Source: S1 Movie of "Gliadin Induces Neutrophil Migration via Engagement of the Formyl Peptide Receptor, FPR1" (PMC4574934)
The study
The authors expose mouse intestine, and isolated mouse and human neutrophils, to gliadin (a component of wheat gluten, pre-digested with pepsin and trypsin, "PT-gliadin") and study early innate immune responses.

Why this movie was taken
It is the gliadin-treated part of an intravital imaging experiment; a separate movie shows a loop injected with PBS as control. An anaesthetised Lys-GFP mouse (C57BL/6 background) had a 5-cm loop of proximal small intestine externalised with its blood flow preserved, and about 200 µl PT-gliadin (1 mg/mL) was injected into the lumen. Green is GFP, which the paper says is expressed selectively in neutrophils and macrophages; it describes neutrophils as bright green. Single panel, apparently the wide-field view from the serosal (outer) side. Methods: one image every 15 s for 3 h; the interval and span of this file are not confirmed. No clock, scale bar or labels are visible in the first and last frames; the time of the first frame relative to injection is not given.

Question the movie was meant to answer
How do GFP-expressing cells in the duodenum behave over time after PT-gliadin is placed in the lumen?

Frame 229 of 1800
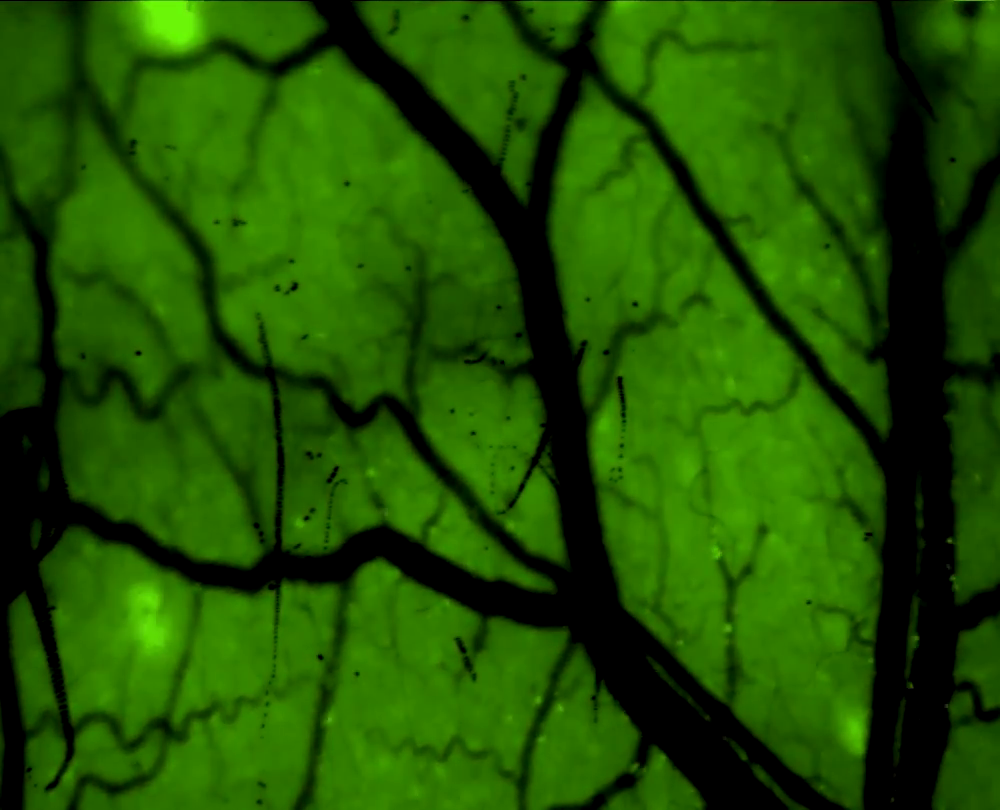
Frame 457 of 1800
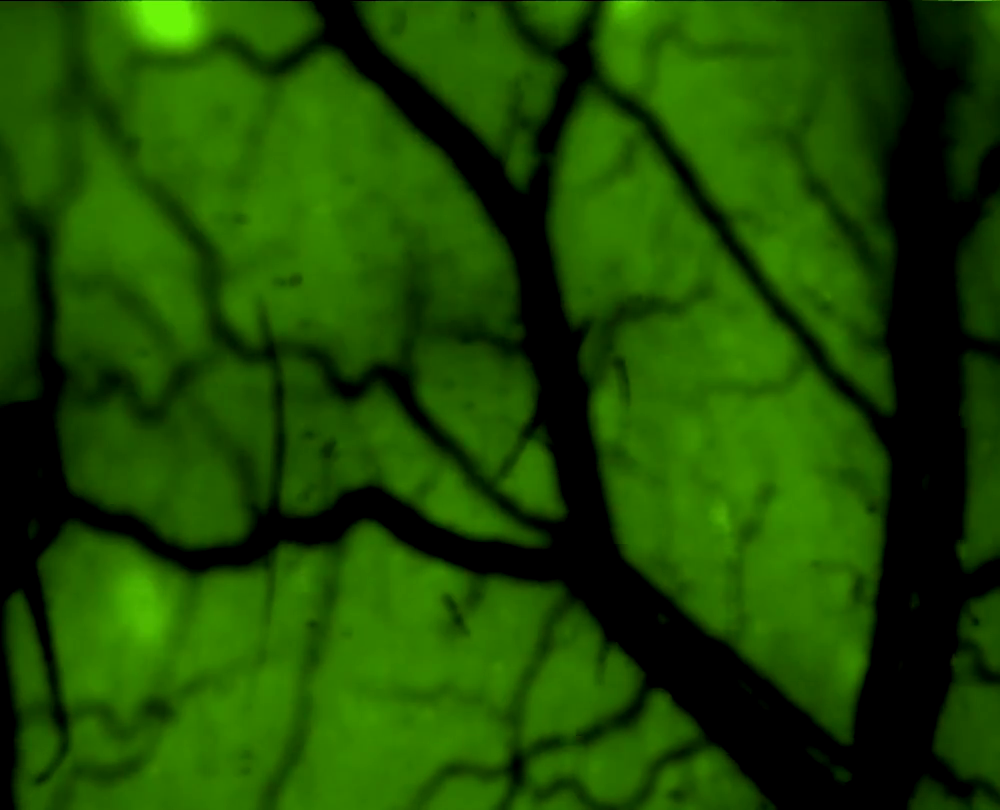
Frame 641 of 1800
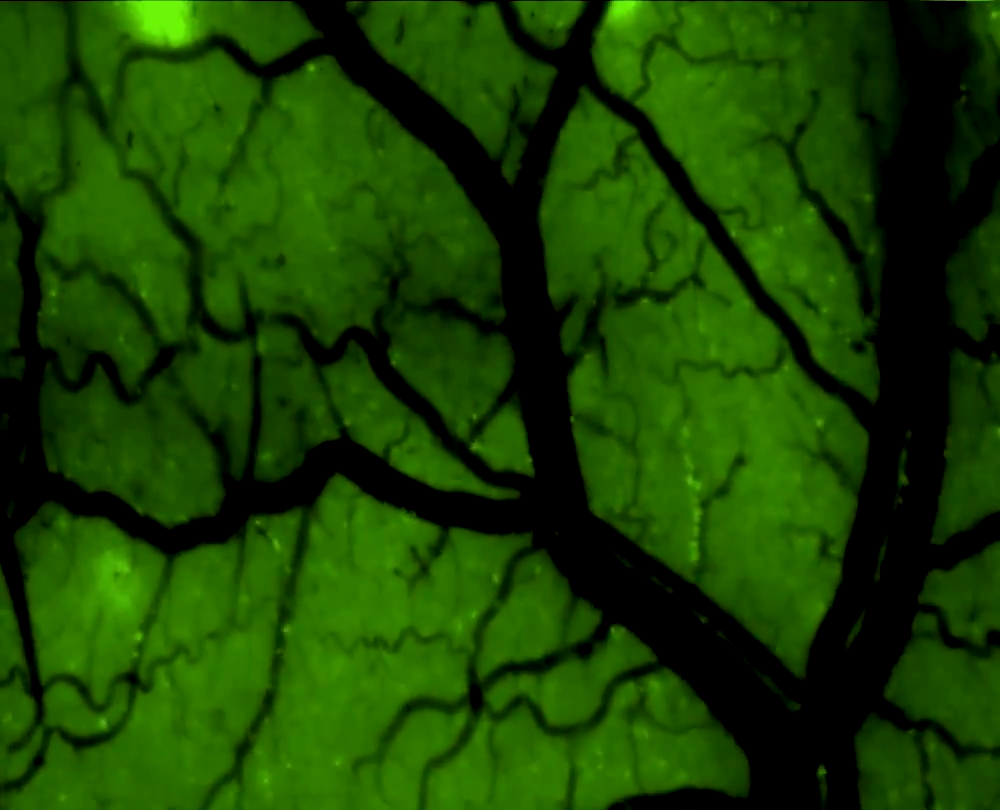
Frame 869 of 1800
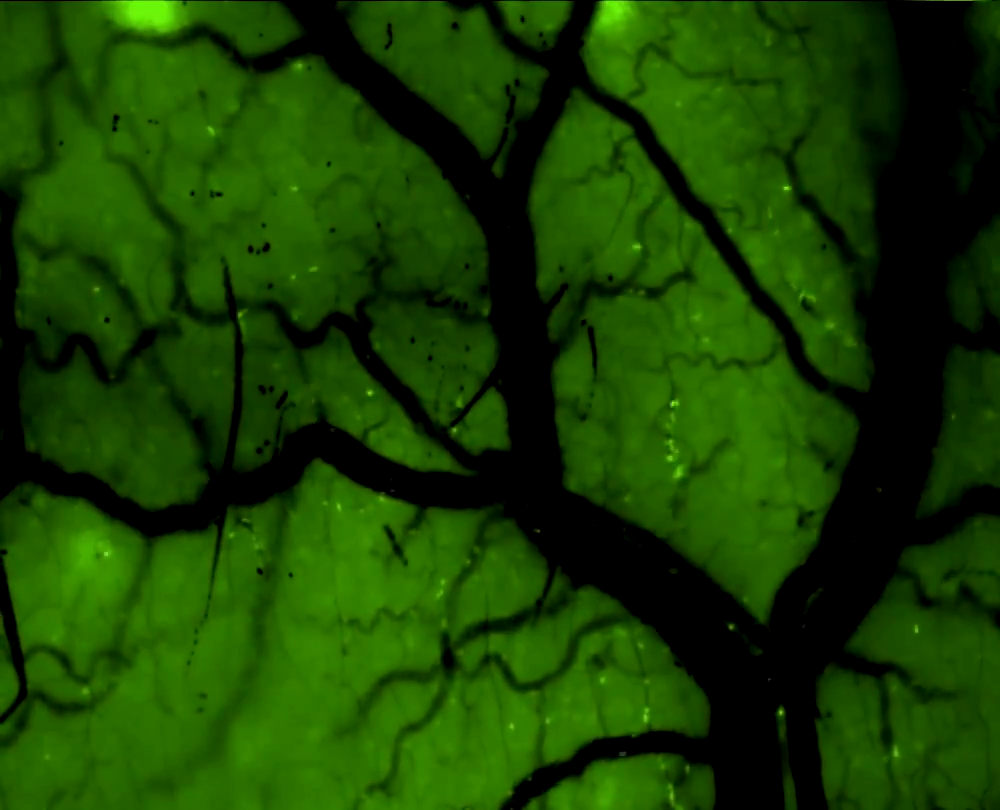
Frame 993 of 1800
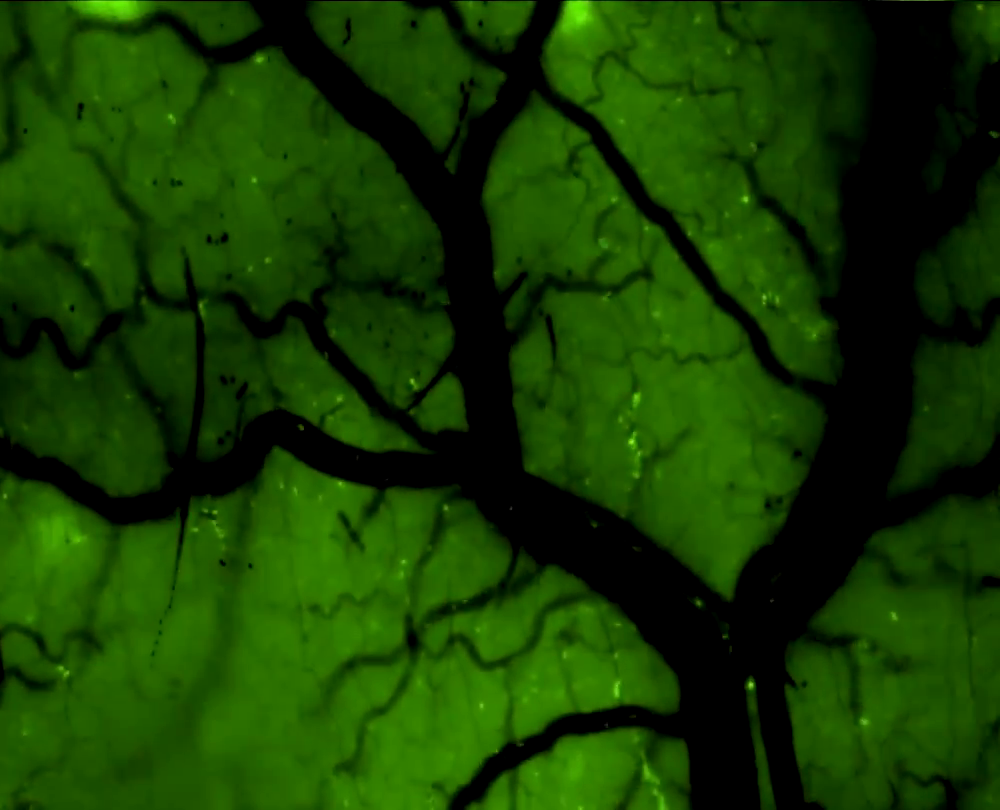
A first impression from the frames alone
Recruitment respects a vessel fork: one limb and the stem fill with cells while the sister limb stays bare. Seen: GFP-bright cells start on one limb near frame 154, and by 616-719 they bead along that limb and down the stem. The other limb of the same fork stays a dark vessel with almost no cells at 616, 641, 719, 770 and later. Established: adhesion is normally favoured in venules, and blood from converging limbs can stay layered in the stem. Inference: if the Y is a converging venule, the signal enters from the tissue drained by one limb and is carried downstream, so this would be a drainage-territory response rather than a general change in the wall. The bare sister limb shares the same outlet, so simple outflow stasis alone explains the pattern poorly. If the bare limb is an arteriole or lies deeper, the asymmetry is trivial.

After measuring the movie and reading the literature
White cells fill one branch, spare its twin
At one fork of a small vein in one gliadin-treated mouse gut, white blood cells packed one of the two joining branches and then mostly lined the same side of the shared outlet, while the twin branch kept its dark blood column and held almost no cells.

What is missing comes first. There is no plasma dye, no wall or macrophage stain, no map of gliadin in the lumen, and only one fork in one animal. The cause of the asymmetry is therefore untested.

The asymmetry itself is real. In early frames single bright cells run from the fork of this small Y-shaped vessel down its stem, so the arms most likely drain into the stem. Fewer early events were counted in the right arm than the left (8 against 26), so supply was unequal from the start. Cells appear at the left arm's upstream tip within the first 140 frames, and a standing cluster is clear by 142-154. Its front moves towards the fork. After a blurred gap, frames 571-976 show strong standing cells in the left arm in 134 of 136 frames and in the right arm in 0 of 136, with the right arm sharp beside it at 571-670.

The stem does not simply fill. At 616-694 the half that continues the left arm is brighter in 27 of 27 frames, and from 621 strong spots occur there in 58 of 119 frames against 1 of 119 on the other side. But at 571-620 both halves carried spots (7 and 10 of 17 frames), so one-sidedness is a later state and not a rule. Stem beads fade by about 841-868. Layered flow is a fair inference, but no cell was followed from arm to bead.

As the left arm fills it loses its dark red-cell column (0.32 to 0.90 of tissue brightness), while the right arm's stays near 0.6. Plugging or slow flow inside that arm is thus at least as likely as a signal from the tissue it drains. Outlet stasis is unlikely, since the right arm shares the outlet. A sticky patch of wall, as in the ICAM-1 hot spots described in inflamed mouse gut (PMC10378177), or adhesion where capillaries widen into venules (PMC6008471), would look the same.

The one PBS fork scored stayed nearly clean, but the PBS loop grew a focal cluster elsewhere. Focal accumulation is therefore not specific to gliadin.

The source paper enlarges this very fork in Fig 1A and uses it only to show recruitment. I call it a new case of a known kind: focal venular arrest, with a sister arm as an unusually clean internal comparison. Flow dye and wall staining over many forks, in both loops, would decide.

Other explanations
1) Plugging/low flow within the left limb, 35%. FOR: dark column replaced from the tip inward, right unchanged. AGAINST as trigger: cells moved along this limb before 150. No flow measurement.
2) Wall heterogeneity or capillary-to-venule expansion, 30%. FOR: starts at the upstream widening; both known elsewhere. No stain.
3) Local injury or other, 15%. FOR: PBS cluster; handled loop.
Explanations that would make the asymmetry trivial, judged separately: bare limb is an arteriole, 5% (early cell motion runs toward the outlet); bare limb out of focus, 5% (edges sharp beside the beads, though it dives beyond its tip); bare limb without flow, 10% (early transits, pale gap at 577, cell-like spots at 592-595 and 712; evidence is weaker late); unequal cell delivery, 15% (26 against 8 early events, though a ratio near 3 does not by itself give 134 against 0). Outlet stasis 5%: the right limb shares the outlet.

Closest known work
NEAREST: PMC10378177 (opened at passages). Inflamed mouse intestine; vessel-associated macrophages create local ICAM-1 hot spots for neutrophil adhesion. Same: organ, focal venular adhesion. Different: LPS, stained walls; no sister tributaries compared in the passages read.
PMC6008471 (opened at passages): adhesion greatest at capillary-to-venule expansions, with streamlines from a joining capillary predicted to extend along the wall. Same: site of onset. Different: mainly microfluidic.
PMC5438556 (opened at passages): adhesion confined to DARC+ venules; does not separate sister venules.
PMC9827561, PMC4735796: abstracts only.
LEFT AS NEW: one in vivo example of two tributaries of the same venule, 134/136 against 0/136 frames, with a mainly one-sided outlet. No such case surfaced in 9 searches; work on converging venules outside this open library is likely and was not checked.

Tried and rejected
First registration gave no output; cv2 missing; redone at half resolution. Frames ~300-567 excluded as defocused; after 976 no automatic scoring. The 1.25x score is biased against dark lumens, so a local-contrast spot test was added. Path shifts of 4 px did not remove the lumen difference. Transient counts include slow cells repeatedly and, late, edge jitter. Stem bead speed not quoted because hand-placed waypoints drift. PBS cluster area unregistered and background falls, so it shows a cluster, not a rate. Another nearby vessel also beads by 868 while neighbours do not, but no second fork was scored. No times in minutes: frame interval unconfirmed.

